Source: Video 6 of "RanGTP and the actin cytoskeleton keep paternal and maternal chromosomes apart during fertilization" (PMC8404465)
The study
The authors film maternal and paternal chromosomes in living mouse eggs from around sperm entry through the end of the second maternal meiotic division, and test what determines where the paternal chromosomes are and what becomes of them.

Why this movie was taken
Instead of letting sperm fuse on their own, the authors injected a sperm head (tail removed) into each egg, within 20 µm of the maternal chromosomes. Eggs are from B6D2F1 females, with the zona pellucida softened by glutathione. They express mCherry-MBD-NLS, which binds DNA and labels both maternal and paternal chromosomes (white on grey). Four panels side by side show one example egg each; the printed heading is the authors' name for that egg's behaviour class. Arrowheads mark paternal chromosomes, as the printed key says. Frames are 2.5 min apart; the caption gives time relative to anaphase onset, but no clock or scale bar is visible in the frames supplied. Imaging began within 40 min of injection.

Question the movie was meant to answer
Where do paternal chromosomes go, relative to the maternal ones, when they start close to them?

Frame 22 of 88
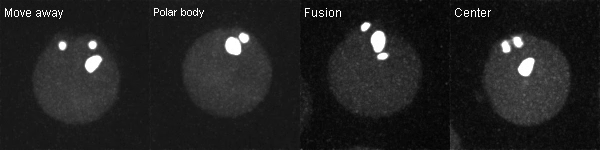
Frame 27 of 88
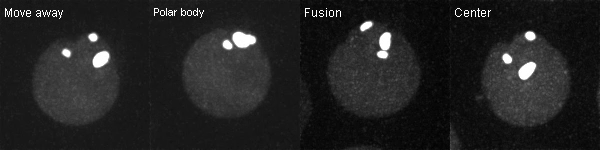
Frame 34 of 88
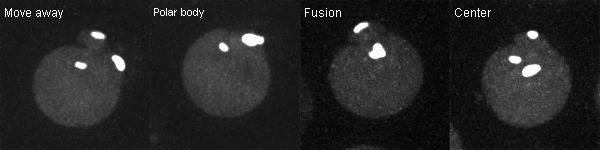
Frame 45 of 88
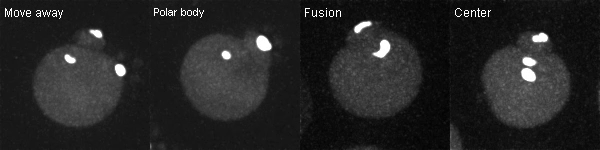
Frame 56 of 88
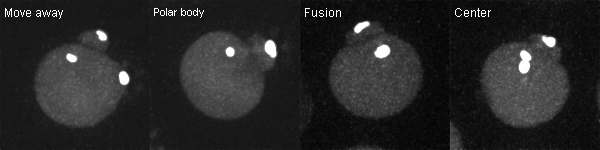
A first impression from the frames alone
Merging may need contact before a time window closes. In Fusion, paternal and retained maternal chromatin press together during anaphase and the seam is gone by about frame 30, while the paternal chromatin is still large and recondensing. In Center, the gap closes only around frames 48-53, after most recondensation; a waist persists through rounding and the two separate visibly around frames 75-80. Contact lasts over an hour in Center without merging, so time in contact is not enough. In mitotic exit in other cells, Ki-67 and BAF change chromosome surfaces so that neighbouring chromosomes first repel, then cluster and are wrapped together. A similar surface or envelope transition could explain early contact merging and late contact failing. Contact area and force also differ between the eggs.

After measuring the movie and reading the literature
Early-meeting parental chromosomes merged; late ones stayed separate
In two of three mouse eggs where sperm chromosomes met the egg's chromosomes within about 50 minutes of their splitting the two became one nucleus, while in two of two eggs where they appeared to meet later they were still two at the end, a pattern that fits a known idea about when nuclear membranes form but is too few eggs, seen in flat projection, to show the cause.

What decides whether sperm and egg chromosomes that meet become one nucleus or two? The first reader proposed that they must meet before a surface or envelope transition. That cause cannot be tested here: no movie labels envelope, BAF or Ki-67, and there are no z-stacks.

The contrast itself is largely there. In Fusion the masses bridge on and off from frame 19 and are lastingly joined from 28, about 40 min after anaphase. In Center they stay apart until frames 51-55, about 75-85 min after that egg's own anaphase, appear joined for 50-68 min, and part at 75-78. Two corrections: the Fusion seam is not finished at frame 30, because the saturated shape becomes lobed again at 42-49 and is compact only from about 53-60; and the panels must be aligned on anaphase, which shrinks but does not remove the difference. Pronuclear swelling starts near frame 62-65 in both, so contact leads it by about 90 min in Fusion and 25 min in Center.

With the other movies the count is small. Early contact gave one body in 2 of 3 eggs: Fusion and V8 LatB, but not V9 DMSO, where early touching parted. Late contact stayed two in 2 of 2: Center and V9 LatB, the latter followed for only about 30 min. V4 and V7 show no parental contact in sampled frames. Treatments and sperm entry differ between these eggs.

The simplest reading, about 50% likely, is ordinary: chromatin together before envelopes form can be wrapped once. The strongest rival is that Center never touches in depth; sections are 3 um, tracking is in XY, and the display is saturated. More evidence counts against a sharp window: in Fusion the paternal mass overlapped the polar-body-bound set early and parted, and Fig. 7C plots LatB eggs reaching zero distance at about 80 and 107 min, nucleus number unstated.

The paper names the outcomes, and Fig. 6A shows Center touching yet separate, but the passages read do not compare meeting time with fate. The idea is in print: Levron et al., as reviewed in PMC4334058, proposed very early enclosure in a common envelope, perhaps favoured by sperm entry near the metaphase plate; BAF-guided enclosure is established in somatic mitosis. What is left is live timing in five eggs. Relating meeting time to nucleus number in the authors' 3D data would test it.

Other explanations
1. Projection: in Center the masses lie at different depths and never truly touch. For: the paper's chromosome movies are maximum projections where stated, optical sections are 3 um and tracking is in XY, display saturated, disks overlap by up to 3.6 px then separate cleanly. Against: the centre distance falls gradually from 27 to ~12-13 px. The same limit applies to the early contacts that parted. Not testable without z. About 28% likely.
2. Contact geometry, force or continued spindle capture: in Fusion the joined masses shorten together; Center is a narrow end-to-end touch, and Fig. 6B plots Center injections deeper. Against: V8 LatB begins as a narrow neck and merges. About 17%.
3. Fusion sphere hides two unresolved envelopes. For: saturation, lobes at 42-49. Against: round swelling to frame 88 and the authors' 'one diploid pronucleus'. About 5%. 
Spliced or repeated frames: excluded beyond frames 1-9.

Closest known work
Nearest: PMC4334058 (passages opened), a review citing Levron et al. 1995 (not opened): single diploid pronuclei form 'most probably by very early enclosure in a common pronuclear envelope rather than by fusion of pronuclear membranes at a later stage', perhaps favoured by sperm entry near the metaphase plate. Same idea. Different: human, static. What is left as new is only live timing of meeting against outcome in 5 mouse eggs, mixed treatments. 
PMC8404465 (source, opened): same eggs and outcomes, no timing comparison. 
PMC7289584 (passages opened): BAF confines membrane to the surface of the chromosome mass; somatic mitosis. 
PMC11288632 (abstract only): meiotic spindle captures sperm contents in C. elegans. 
PMC7544505, PMC8956289 (abstracts only): C. elegans parental genomes stay apart unless lamina or envelopes between them are removed; later stage. 
PMC8786303 (abstract only): Ki-67 in chromosome individualisation and clustering; no zygotes.

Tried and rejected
Frame number as common clock: rejected, anaphase differs by ~9 frames between Fusion and Center. V9 LatB as early contact without merging: rejected, its three masses stay separate at high threshold until frames ~68-71, although they bridge at thresholds 150-180 from about frame 31-41 through halo. Fusion seam finished at frame 30: rejected, lobes return at 42-49. Maternal area rise before contact in Center (74 to 107 px) as resumed nuclear import: not used, the Fusion polar-body set shows a similar rise and fall. Polar body panel: one object at frames 19-25, then the retained set is separate at 27; saturation prevents calling contact, and one script on it returned nothing because of a wrong crop.

